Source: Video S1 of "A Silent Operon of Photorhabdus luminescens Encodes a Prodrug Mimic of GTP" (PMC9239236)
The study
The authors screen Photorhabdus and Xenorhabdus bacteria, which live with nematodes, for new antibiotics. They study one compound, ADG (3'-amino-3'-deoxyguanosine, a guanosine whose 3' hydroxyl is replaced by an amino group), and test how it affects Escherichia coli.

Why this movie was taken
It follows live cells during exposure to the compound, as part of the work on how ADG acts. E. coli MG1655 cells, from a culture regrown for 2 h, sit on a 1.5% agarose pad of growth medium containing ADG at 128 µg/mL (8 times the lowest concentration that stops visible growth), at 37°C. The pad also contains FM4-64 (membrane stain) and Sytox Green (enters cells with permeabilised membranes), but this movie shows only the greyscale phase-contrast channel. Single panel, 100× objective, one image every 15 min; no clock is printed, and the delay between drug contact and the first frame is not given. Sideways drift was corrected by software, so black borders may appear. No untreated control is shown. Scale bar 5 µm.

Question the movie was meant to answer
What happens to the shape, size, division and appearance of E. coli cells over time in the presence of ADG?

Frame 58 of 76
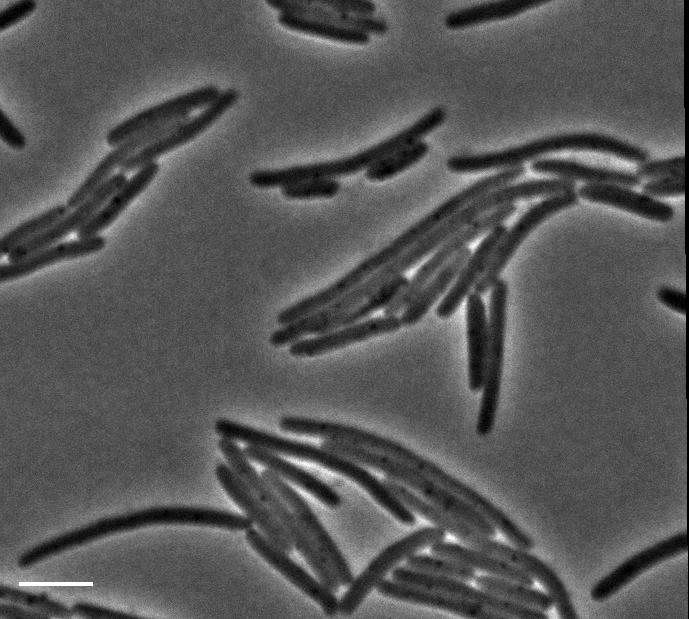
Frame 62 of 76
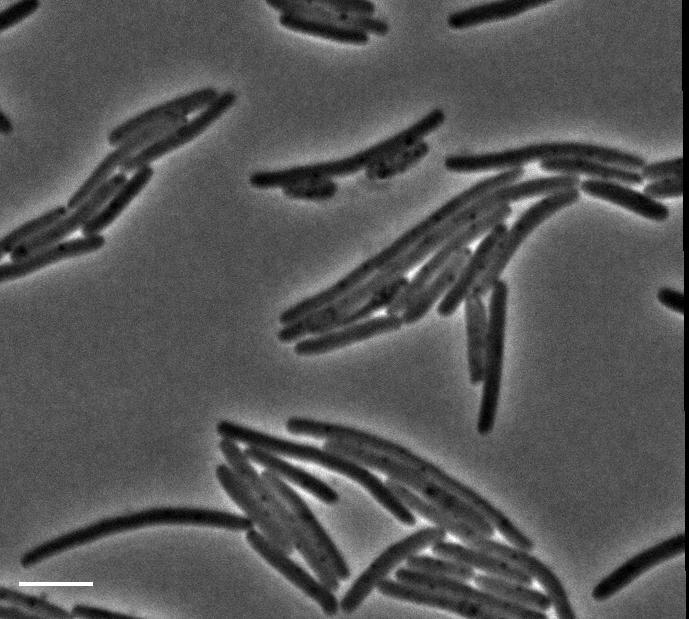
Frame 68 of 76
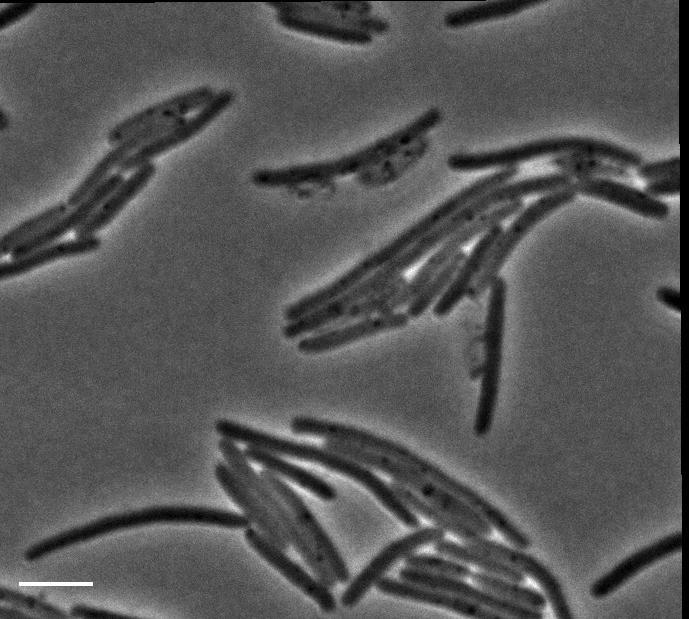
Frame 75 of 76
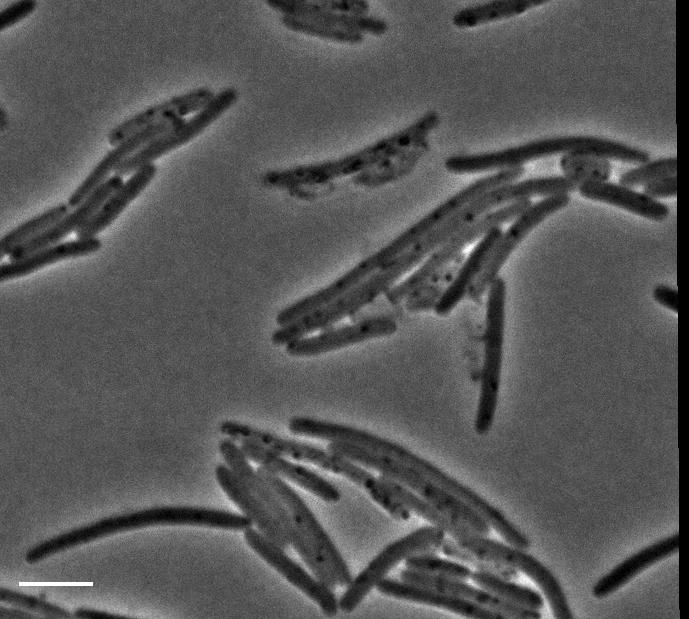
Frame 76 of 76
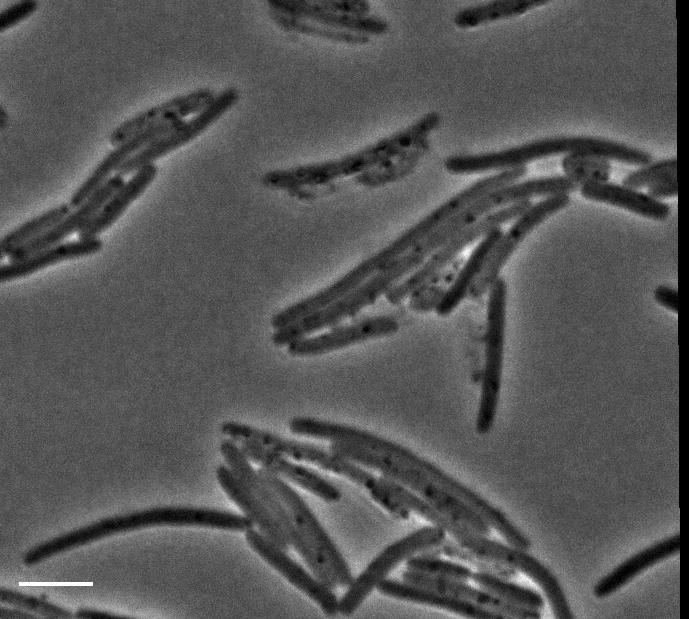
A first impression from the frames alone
Reversible cytoplasmic collapse: a shrunken cell refills and does not lyse. Seen: this arrested rod darkens and shrinks by about 13%, its contents briefly parting, then by frames 67 to 68 it is paler, smooth and near its starting length, and it is still rod-shaped at the end. Two other cells that shrank and darkened later lysed. Inference: sudden water and ion loss can be followed by membrane resealing or ion rebalancing inside a largely intact wall, so the collapse is not a commitment to lysis. Refilling through a leaky membrane of an already dead cell is the main alternative.

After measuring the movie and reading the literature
Shrunken drug-treated bacterium refills; recovery is untested
Under the antibiotic ADG one E. coli rod abruptly shrinks, darkens and shows a brief gap in its contents, then refills over about two hours to a paler, slightly shorter rod that is still whole when the movie ends, but whether it is alive is untested, and of three rods measured to darken and then pale, one burst soon afterwards.

First, what could not be tested: Sytox entry, membrane potential and regrowth. The movie shows phase contrast only, and Fig. S6, the one figure of this experiment, could not be displayed. Whether the refilled cell is alive, and why it refills, is therefore inference.

The observation holds. One non-growing rod in the upper-left clump darkens slightly from frame 54 and collapses between 58 and 59. It shortens by about 15%, its core goes from about 33 to 20 grey levels, and at 59-60 a clear gap splits its contents at an old constriction. The gap is closed by 61. Over 65-68 the rod lengthens and pales, then stays whole and smooth to frame 76, at about 93% of its starting length and paler than it began (37 against 33). Drift, exposure and neighbours do not explain this.

The interpretation is only partly supported. Three rods were measured to darken and then pale while whole; two were intact at the end and one lysed. The one that lysed, the vertical rod, re-widened, regained about 8 px in length, held a pale plateau at 58-61 and burst at 62. The first reader's contrast between a refilling cell and lysing cells is therefore weaker than stated: refilling can precede lysis.

In the target, integrated darkness stays flat on collapse and falls about 17% on refilling, which suggests leakage. Several results go against this. The vertical rod lost signal at collapse instead. The right-hand rod returned to its former darkness (27.8 to 29.6). Both intact rods outlasted the vertical rod's plateau. Phase darkness is nonlinear, and a control rod scatters by up to about 7%.

I favour condensation through membrane damage followed by passive swelling of a leaky, probably dead cell (about 65%), with resealing at about 25%.

The searched passages of the source paper use the movie only to show elongation; Fig. 6 shows FtsZ after 1 h. The nearest paper opened, PMC8055701, shows the same fragmented, dense cytoplasm under ciprofloxacin and kanamycin, with SYTOX entry, about 90% later lysis and no recovery on washout. PMC3869158 infers membrane resealing after osmotic shock. What is left as new is a similar collapse under ADG and slow refilling to a whole rod in two cells of one movie: a new case of a known kind.

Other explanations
(1) Transient membrane failure then resealing or ion rebalancing: ~25%. For: 2 of 3 rods stay whole 8-10 frames after refilling, the gap closes within two frames, the right rod regains its darkness; GFP loss consistent with resealing is reported after hypo-osmotic shock (PMC3869158). Against: apparent loss of material on refilling in the target, no regrowth, lysis after refilling in 1 of 3. (2) Pad osmolarity or drying: ~4%. Against: collapses are asynchronous (about 49, 59 and 62) and neighbours do not follow. (3) Focus, tilt or halo: ~4%. Frame 56 is blurred and lost contact with a neighbour can darken a rod; against: tip movement, internal gap, steady neighbour. (4) Late division at the notch: ~2%. The gap lies at an old constriction, but it closes and no daughters separate.

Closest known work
PMC8055701 (opened, passages), nearest: same - E. coli under ciprofloxacin or kanamycin, cytoplasm fragments and grows denser with phase-light gaps, turgor lost, SYTOX entry, ~90% later lyse; kanamycin cells show length oscillations with ~20 min period. Differs - other drugs; condensation is called irreversible with no recovery on washout; no refilling over ~2 h in the passages read. LEFT AS NEW: condensation-like collapse under ADG and slow refilling to a whole rod in 2 cells; not that collapse is survivable. PMC3869158 (opened, passages): some cells lose GFP yet stay phase dark, partial loss read as rupture then resealing; differs - hypo-osmotic shock of channel mutants, seconds. PMC11774018 (opened, passages): LL37, no useful match. PMC8372035 (abstract only): beta-lactam lysis. PMC12442806, plasmolysis in starving bacteria: seen as a reference, could not be opened.

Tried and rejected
Exposure jumps, spliced frames and drift do not explain it. The first tip trace failed in some frames (46, 50, 56) and was replaced by a check, whose lower marker failed in 69-73. Some vertical-rod tip values (27, and those after lysis) are tracking failures and not used. A whole-field transient-darkening search also lit up drift borders and moving cells, so candidates were checked by eye and give no population rate. Results against my reading: vertical-rod integrated signal fell at collapse, not on refilling, so 'water leaves first, material leaves on refilling' holds for the target only; the right rod returned to baseline darkness; both intact rods outlasted the vertical rod's plateau. That the two short rods re-lengthened before lysis was seen by eye only and is not claimed.

